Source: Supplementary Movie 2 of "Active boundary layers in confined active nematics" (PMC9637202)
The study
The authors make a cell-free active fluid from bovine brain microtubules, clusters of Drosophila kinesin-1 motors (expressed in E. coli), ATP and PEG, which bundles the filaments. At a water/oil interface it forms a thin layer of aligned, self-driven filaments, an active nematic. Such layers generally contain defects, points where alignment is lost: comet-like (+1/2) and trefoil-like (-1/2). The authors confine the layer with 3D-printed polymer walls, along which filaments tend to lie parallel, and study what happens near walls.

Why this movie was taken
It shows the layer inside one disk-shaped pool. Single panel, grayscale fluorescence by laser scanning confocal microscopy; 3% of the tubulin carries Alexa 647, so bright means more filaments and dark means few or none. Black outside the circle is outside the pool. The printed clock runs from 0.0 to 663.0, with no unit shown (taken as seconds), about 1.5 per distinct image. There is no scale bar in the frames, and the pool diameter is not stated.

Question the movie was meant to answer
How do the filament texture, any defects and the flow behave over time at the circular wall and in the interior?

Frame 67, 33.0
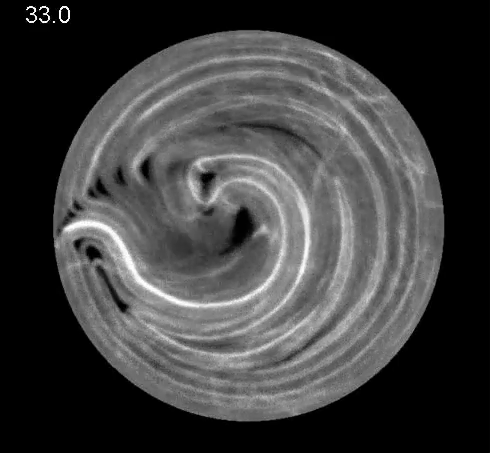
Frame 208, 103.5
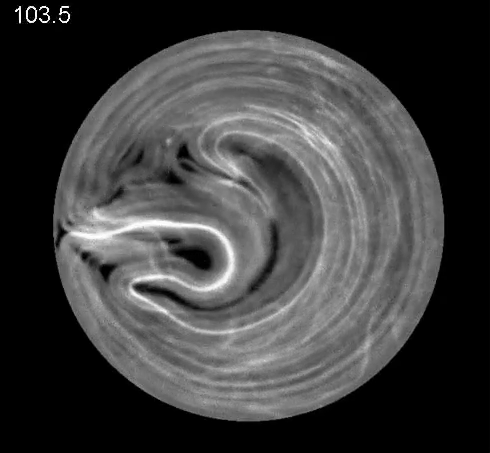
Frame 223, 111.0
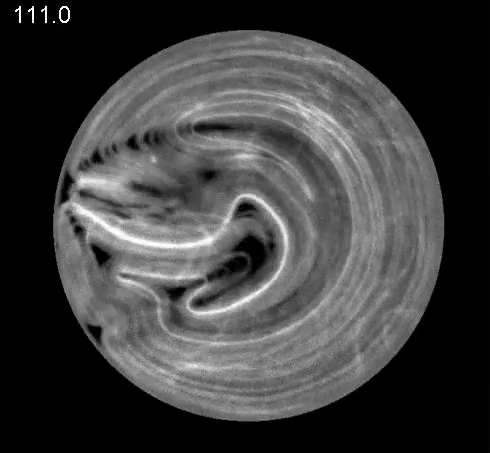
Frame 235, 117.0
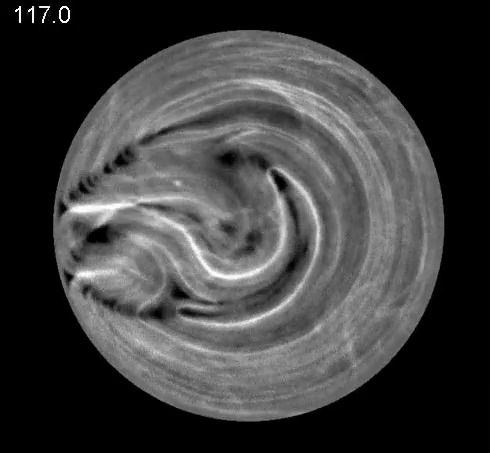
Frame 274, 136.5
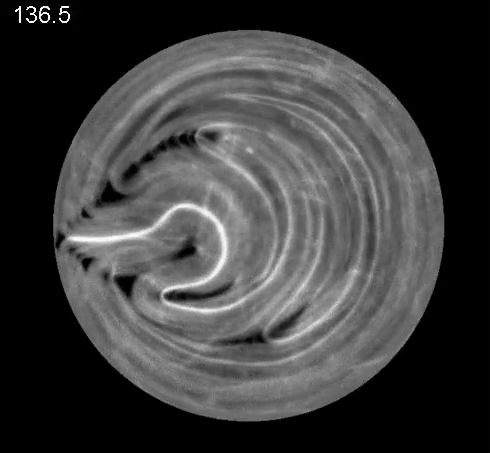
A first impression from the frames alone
Like-signed wall defects fuse repeatedly, yet the root keeps the shape of a single defect: where does the charge go?. A wall site where filaments from both sides turn inward has the geometry of a negative half-charge boundary defect. Two such sites should repel elastically and, if merged without compensation, leave a stronger negative defect with two stems separated by wall-parallel filaments. Around 111-121.5 the movie shows two stems and two wall sites merging, and afterwards one stem flanked by two void rows. This happens about fifteen times in the notes. Either a comet-like defect is absorbed in the closing wedge, or a negative defect leaves along the void rows into the interior. The fusions are seen; charges and the missing partner are inferred from shape. Flow overcoming repulsion would be a non-equilibrium route to coalescence.

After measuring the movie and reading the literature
Merging wall defects swallow a comet between them
When two negative defects on the pool wall slide together, a positive comet-shaped defect caught between them appears to be used up (clear in one of the two fusions that could be mapped), leaving one ordinary wall defect, as the authors themselves describe.

First, what could not be shown: a closed charge budget through a fusion. My colour proxy for it gave a positive root region instead of a steady -1/2 and did not conserve the pool total, and winding was unstable during the fusion itself. The conclusion below rests on where the charges sit in the authors' own overlay.

The layer is usually organised by one wall defect: filaments lying along the wall turn inward from both sides and leave as one bright stem. The first reader noticed that new wall spots slide into this root and fuse, yet it keeps the look of a single defect.

The fusions are seen. In frames 211-256 two new sites appear, one on either side of the root. The first joins by clock 111. The remaining two close from 44 to 14 degrees apart and are one spot at clock 120, which stays single. The kymograph shows about 15-17 joins in the movie, by eye. Three later episodes show a bent bridge of filaments pinched between stems.

Where does the charge go? Supplementary Movie 3 matches main frames 211-262 and overlays local charge. In one of its two fusions a positive blob in the wedge moves from 33 to 14 pixels from the wall and is gone from the wedge when two negative blobs become one. The other fusion is only compatible. After these fusions, winding around the root reads -1/2 in 815 of 1275 readings, 0 in 434, +1/2 in 24 and -1 in 2; plain wall reads 0 in 280 of 280. The method often misses the root, so this argues against growing charge without excluding it.

The reader's first option, a comet absorbed in the closing wedge, is therefore best supported for one fusion and inferred for the rest. Escape of a negative defect is less likely but not excluded. Flow overcoming repulsion is untested: one of two sites outran film 30-40 degrees behind it, but local flow was not separated. The authors instead map an attractive active force.

Merging recurs in three independent recordings: Movie 4c, and joining branches in Movies 1 and 5, where I measured no charge.

None of this is new. The paper states the intercalated +1/2 and the brief -1 state, draws the charges in Fig. 2i,j and Supplementary Fig. 4a-d, shows disk mergers in Supplementary Fig. 3c, and argues charge balance in the review file. The observation is confirmed; the question was already answered.

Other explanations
(1) A negative defect escapes along the void rows while the comet remains. Against: in 1 clear fusion the wedge + blob reaches the wall and two - blobs become one. For: the budget proxy does not close, small + remnants remain briefly at 173 and 180 deg (clock 120.5-121), and alternating blobs crowd the rows. About 9 percent. (2) The root's charge grows lastingly. Against: -1 in only 2 of 1275 readings after fusion, and no trend from clock 123 to 650; the many 0 readings show undercounting, so it is not excluded by winding alone. A brief -1 at contact is what the authors propose. About 3 percent. (3) Incoming gaps carry no charge. Against: new sites grow stems and void rows, and - blobs sit near them. For: the overlay is crowded and some sites lack a clean - blob. About 3 percent. (4) What drives the approach: a separate question. The lower-angle site moved about 2.8 deg per clock unit, and correlation flow there was 2.2-3.9 but includes the site itself. The other moved about 2.1 against about 0.8-0.9 in film 30-40 deg behind it. Local advection was not separated, so flow as the driver is neither shown nor excluded. The paper attributes the approach to net active force.

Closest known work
PMC9637202 (source; opened): same movie, same event, same charge budget and an active-force account of like-sign attraction. Nothing is left as new beyond an unfinished speed comparison. PMC6180060 (opened, passages only): boundary alignment and +1/2 defects reaching the edge in bacterial colonies; no wall-defect merging in those passages. PMC9929493 (abstract only): an activity jump traps defects like a wall. PMC5121334 (abstract only): +1/2 defects repel on active shells. Searches in checks gave nothing closer.

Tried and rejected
Plain structure-tensor defects: many spurious pairs in void rows. Full-ring winding scattered from -3 to +3.5. Windowed structure-tensor winding read 0 on the known root, failing its positive control; discarded. Ridge-weighted winding: -1/2 in 206 of 280 readings in the calibration stretch, but only 86 of 205 before the window, 39 of 110 at clock 522-555 and 30 of 70 at 345-365, so it detects the root irregularly; during fusion it depends on depth. Colour-proxy charge budget: pool total not constant (19 percent) and root region positive; not quantitative. First circle script crashed; refit R = 195.6 px.

